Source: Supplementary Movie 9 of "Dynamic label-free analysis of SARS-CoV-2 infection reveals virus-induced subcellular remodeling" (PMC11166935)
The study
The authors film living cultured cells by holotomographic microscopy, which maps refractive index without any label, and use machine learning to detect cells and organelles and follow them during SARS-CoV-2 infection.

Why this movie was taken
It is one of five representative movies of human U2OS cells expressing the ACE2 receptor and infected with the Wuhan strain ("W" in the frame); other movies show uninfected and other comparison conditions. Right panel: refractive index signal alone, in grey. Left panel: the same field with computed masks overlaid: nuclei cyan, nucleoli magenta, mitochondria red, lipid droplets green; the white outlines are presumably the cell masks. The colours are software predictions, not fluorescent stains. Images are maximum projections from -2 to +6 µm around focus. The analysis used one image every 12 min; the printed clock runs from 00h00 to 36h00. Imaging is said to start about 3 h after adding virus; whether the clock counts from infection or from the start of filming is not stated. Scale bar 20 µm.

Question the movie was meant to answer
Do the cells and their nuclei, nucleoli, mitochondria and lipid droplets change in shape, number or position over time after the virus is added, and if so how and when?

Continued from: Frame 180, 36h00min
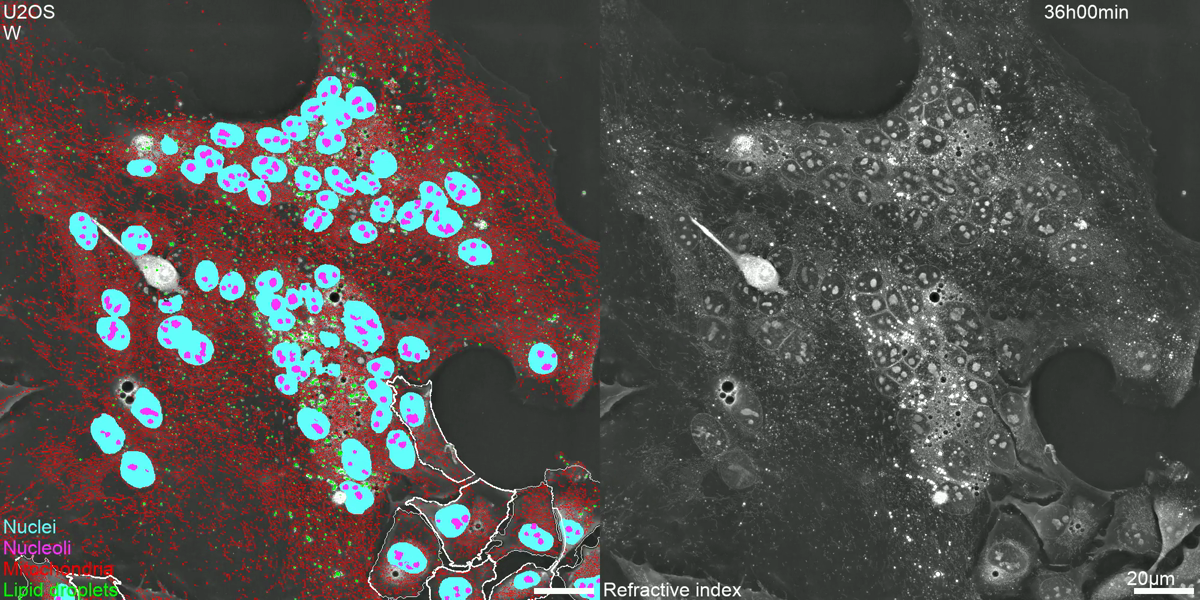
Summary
ACE2-bearing U2OS cells begin as separate, migrating cells with threadlike mitochondria and sparse lipid droplets. For about 13 h they mainly divide: cells round up, cleave and respread as daughters with nuclei and nucleoli. Likely cell-cell fusion appears at about 13h30 to 14h at two sites, when nuclei from separate cells share an outline and converge; a daughter born at 14h00 joins one syncytium by 14h48. By 17h12 the upper syncytium has at least seven nuclei. Fusion then spreads in chains, and syncytia join one another by about 24 h and take in the sparse right margin by 26-28 h. In other work, surface spike binds ACE2 on neighbours and drives this fusion [PMC10507024]; microtubule motors and contraction probably gather the nuclei. They form crescents and columns around granular cytoplasm that holds small vacuoles from about 17 h and grows rich in droplets after about 20 h. Unfused cells still cleave at 26h00, 26h48 and 33h24. At 36h00 a giant syncytium covers most of the field, its nuclei and nucleoli largely intact.

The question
This movie answers it largely. Cell shape and nuclear position change clearly: separate cells at 00h00 and 05h48 become syncytia by 17h12 and a giant sheet by 24h24 and 36h00, with clustered nuclei. Nuclear number per syncytium rises mainly by fusion. Nucleoli persist: among nuclei that can be separated, there are about three per nucleus throughout, and they keep about 11-13% of the nuclear area. Lipid droplets increase late: mapped droplet area per cell-covered area stays nearly flat from about 5 to 17 h, then rises roughly threefold by the end, both in the hubs and across the sheet. It keeps rising after 24 h while background brightness is steady. A second Wuhan-infected movie shows the same late rise. Two uninfected movies show no rise relative to mapped mitochondria and no syncytia, and a movie of cells fused by Syncytin-1, without virus, shows a fall despite large syncytia over 35 h. Fusion alone therefore does not explain the droplets; infection probably does, in line with other work [PMC7773323]. Nuclear clustering itself also occurs with Syncytin-1, so it follows from fusion rather than specifically from virus. Mitochondria spread through the shared cytoplasm; late dots instead of threads may reflect imaging or segmentation. No viral marker shows which cells are infected.

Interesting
First, droplets accumulate some hours after fusion begins, so fusion and lipid storage are separable steps. Later infection stages may drive storage, or pooled cytoplasm may spread viral products to newly joined cells. Confidence is fairly high for the rise, low for the cause. Imaging viral RNA with a droplet dye, with and without a fusion blocker or an inhibitor of droplet synthesis, would test it.

Second, separable nuclei shrink from about 100 µm² in mapped area early on to about 80 to 85 µm² after 31 h. Part of the fall comes by 7 h, before fusion, so repeated division contributes; shared cytoplasm, compaction or split masks may add to it. Confidence is moderate. Tracking the volume of each nucleus before and after fusion would test it.

Third, unfused cells divide beside syncytia, yet I saw no clear mitosis within one. Syncytial nuclei may be arrested, but crowding could hide divisions. Confidence is low to moderate. A FUCCI reporter, EdU labelling and phospho-histone H3 staining would distinguish arrest from missed mitosis.

Fourth, one slender cell stays sharply bounded while crawling over the syncytium, and is still unfused at 36h00. It may have low ACE2 or a resistant cortex, or simply poor membrane contact. I am fairly sure it is unfused but unsure why. Post-movie staining for ACE2, spike and viral RNA, with a cytoplasmic dye-transfer assay, would test these options.

